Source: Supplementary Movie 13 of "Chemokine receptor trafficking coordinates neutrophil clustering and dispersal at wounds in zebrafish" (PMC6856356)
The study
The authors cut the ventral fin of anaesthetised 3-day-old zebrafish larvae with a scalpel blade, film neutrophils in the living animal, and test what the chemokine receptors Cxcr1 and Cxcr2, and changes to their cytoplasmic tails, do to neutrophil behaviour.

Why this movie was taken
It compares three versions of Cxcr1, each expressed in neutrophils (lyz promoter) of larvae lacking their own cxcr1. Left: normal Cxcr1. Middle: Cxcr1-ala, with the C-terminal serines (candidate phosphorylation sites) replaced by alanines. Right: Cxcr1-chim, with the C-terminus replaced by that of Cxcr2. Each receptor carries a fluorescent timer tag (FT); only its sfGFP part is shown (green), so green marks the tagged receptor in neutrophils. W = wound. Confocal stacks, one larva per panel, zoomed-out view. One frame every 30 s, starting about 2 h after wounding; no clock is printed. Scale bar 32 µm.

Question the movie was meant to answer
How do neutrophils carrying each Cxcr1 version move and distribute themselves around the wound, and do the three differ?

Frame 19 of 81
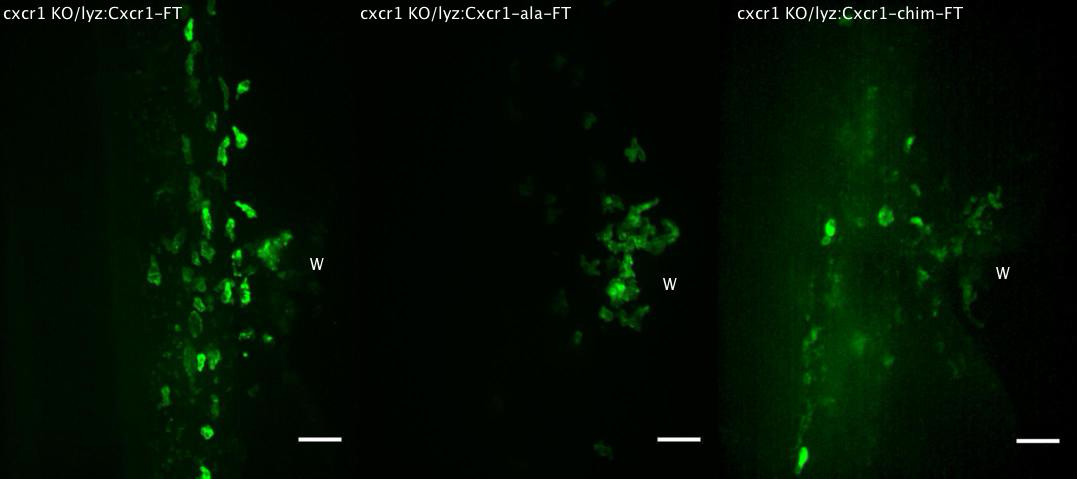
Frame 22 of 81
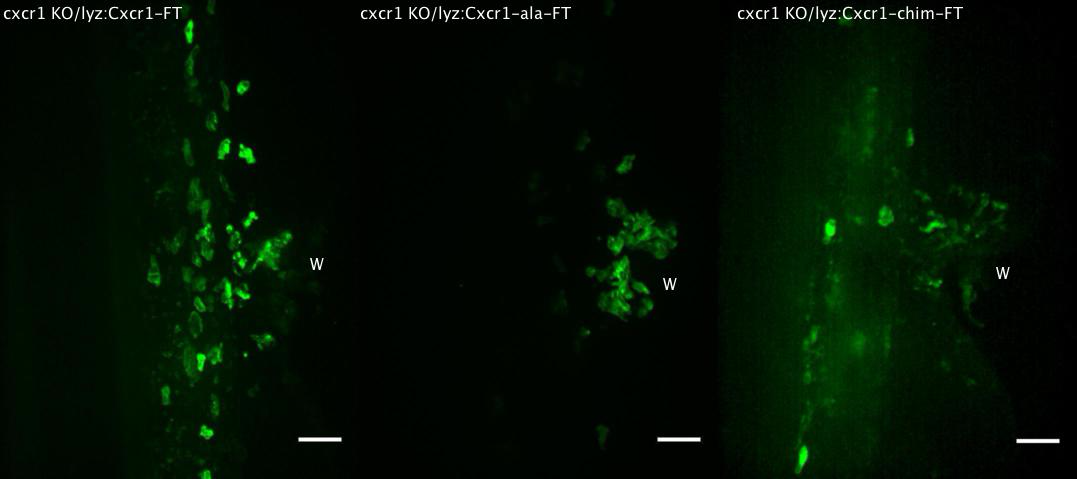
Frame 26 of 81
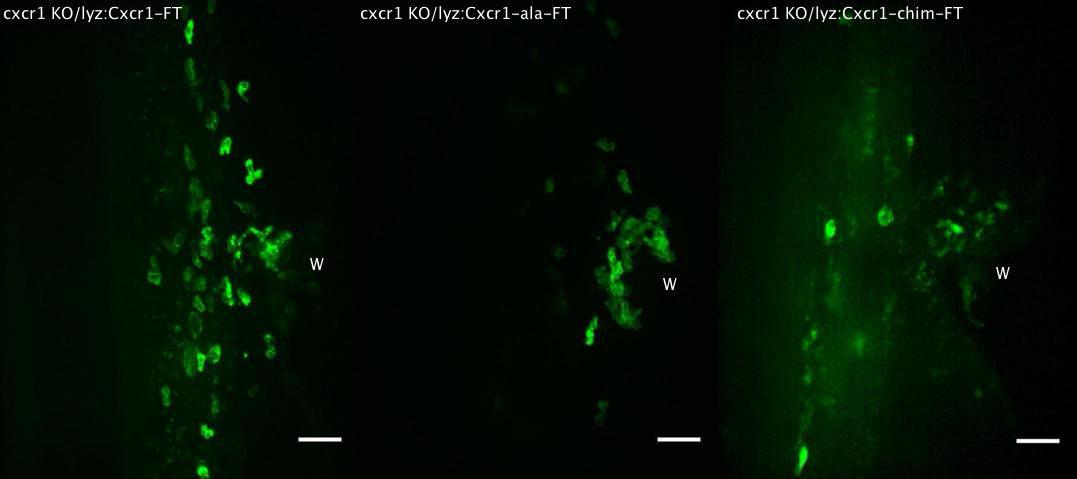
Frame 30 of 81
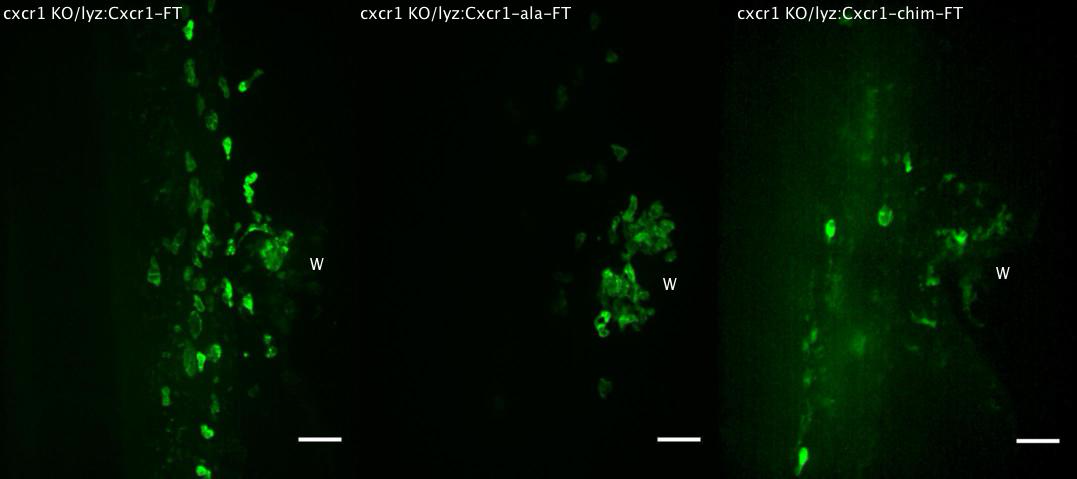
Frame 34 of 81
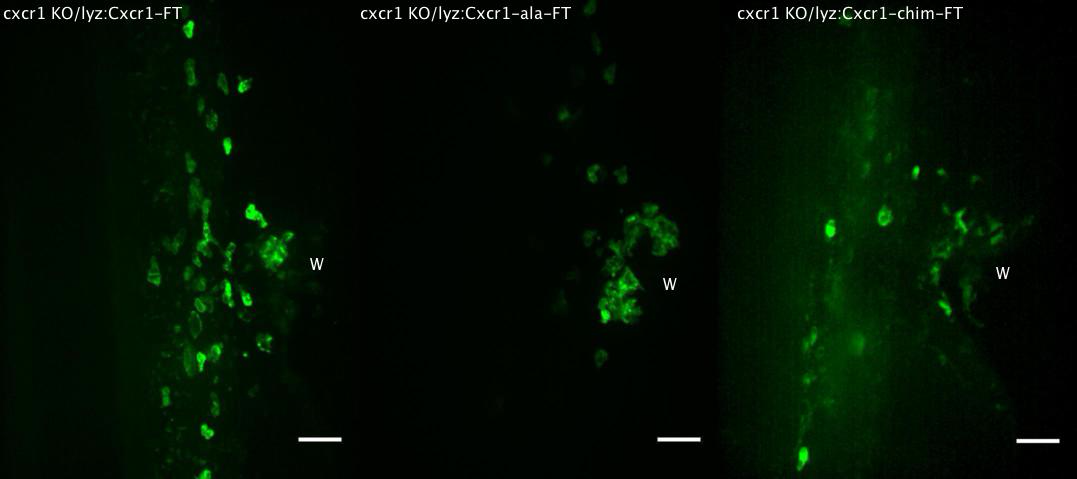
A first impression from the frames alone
Running neutrophils stop short of the wound and stay stopped. Seen: with normal Cxcr1, a fin-fold cell that ran earlier rounds up at about frame 19 and stays at nearly the same place to frame 81, about 31 min; another below it holds from about frame 33. With Cxcr1-chim, a bright cell above the wound travels roughly 30 µm woundward over frames 51-65, then stays put to the end. The Cxcr1-ala outliers that can be followed keep advancing until near the crowd. Established: C-terminal phosphorylation can desensitise chemokine receptors, and the Cxcr2 tail may retain phosphorylation sites. Inference: arrest in transit could mark loss of response that the alanine tail resists. Barriers, gradient decay or matrix differences could also explain it.

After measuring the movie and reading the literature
Some running neutrophils halt before reaching the wound
In one fish larva with the normal Cxcr1 receptor, two of four bright immune cells running towards a fin wound stopped more than 100 µm short and stayed, against none of eight in one larva with a receptor lacking its phosphorylation sites, but most other cells of the first larva fell still at about the same time, so a whole-larva slowdown explains the stops at least as well as the receptor.

Some neutrophils running towards the wound do stop short. In the normal-Cxcr1 larva, 2 of 4 bright runners stop: A about 146 µm from the wound label for about 31 minutes, B about 113 µm away from frame 18-22. In the ala larva 0 of about 8 stop, and none pauses longer than 2.5 minutes. In the chim larva 1 of 2 stops, but is seen still for only 9.5 minutes before the film ends. Drift and repeated frames are excluded. With one larva each, 2 of 4 against 0 of 8 gives p=0.09, and cells of one larva are not independent.

The cause is untested, and the extra measurements went against the receptor reading. Counting every cell that becomes still more than 80 µm from the wound, 12 of 18 such events in the WT larva begin in frames 9-18, at all distances and along the CHT file. Movie 12 shows a similar bunching in the Cxcr2-chim larva, 10 of 24 in frames 39-48, but its Cxcr2-WT larva also slows strongly and then recovers. Cells lacking Cxcr1 altogether still approach at about 3-5 µm/min (Figs 3g, S13b), so losing Cxcr1 input alone should not halt a cell. Cell C carries a receptor that stays at the membrane, contrast inside the stopped cells hardly changes, and another chim cell paused and resumed.

In favour of the receptor: the two larvae that slow lastingly both carry the Cxcr1 tail, and both ala larvae stay mobile. B stopped while D, in contact with it moments before, ran on to the wound, so neither place nor larva-wide timing explains everything.

I therefore put larva-wide slowing first (about 45%), receptor loss second (25%) and ordinary pauses third (18%).

In print, the source paper reports slower WT approach and blames internalisation (Fig. 6). Its Fig. 6a contains the stopped cells without comment, and its forward tracks must reach the wound area, so cells that never arrive are not counted there. Arrest by receptor desensitisation at swarms is known in mouse. What is left as new is the uncounted share of cells that stop on the way. The deciding test is that share across the authors' 9 WT, 6 ala and 7 chim larvae, with CHT motility in the same fish as the control for general slowing.

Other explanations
Receptor internalisation removing motility drive (about 25%). For: the two larvae with lasting slowing, Cxcr1-WT and Movie 12 Cxcr2-chim, both carry the Cxcr1 tail, and ala larvae stay mobile (2 of 2 films); B stopped while D, in contact with it, ran on; Cxcr1 internalisation is graded out to 150-200 µm. Against: the four results listed first above; also within-cell contrast barely changed on stopping (CV A 0.26 to 0.31, B 0.26 to 0.28, C 0.30 to 0.31; limited by resolution and saturation); in Movie 2 the Cxcr1-FT larva, with its endogenous receptors, becomes less static.
Ordinary long pauses (about 18%), leading reading for C. For: the other chim cell paused and resumed, C is censored. Against: A, 65 frames.
Barrier or weak gradient at the site (about 8%). For: A, B, C lie just on the fin side of the CHT line in Fig. 6a; two chim cells used one resting place. Against: D left B's side for the wound.
Death or change of depth (about 4%): A keeps protruding; its integrated signal is unchanged (13.1k to 13.4k) while C's rises (11.2k to 16.8k), which could be a depth change.
Drift, repeated frames: excluded.

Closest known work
PMC6856356 (source, opened): same variants and same mechanism, as mean speeds of arriving cells; left as new is only the count of cells that stop on the way.
PMC9038224 (review, opened): nearest outside paper. It describes Kienle 2021: GRK2-driven receptor desensitisation makes mouse neutrophils stop where swarms accumulate; GRK2-null cells move faster and do not stop. Same principle; differs in mouse, kinase loss instead of tail mutants, and arrest at the swarm rather than >100 µm short. It also mentions TRPM2/FPR1 internalisation arresting neutrophils in gradients.
PMC8648768 (not opened): commentary on Kienle 2021.
PMC5505660 (Powell 2017): could not be opened, so not compared.
Six searches returned no report of Cxcr1-tail-dependent arrest in transit.

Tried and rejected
Nearest-neighbour linker missed A-C, so its zero for ala was discarded. The seeded tracker swaps B with D from frame 13, so B's outcome comes from kymograph and close-up. Within-cell contrast was uninformative. Movie 10 static share uninformative. Pooling WT and chim (p=0.055) rejected, as it pools receptors predicted to behave differently. My first ranking, receptor loss ahead of larva-wide slowing, was reversed after checks. The back-tracked run lengths in a check are rough in the crowded file, so onset times are used, not run lengths.

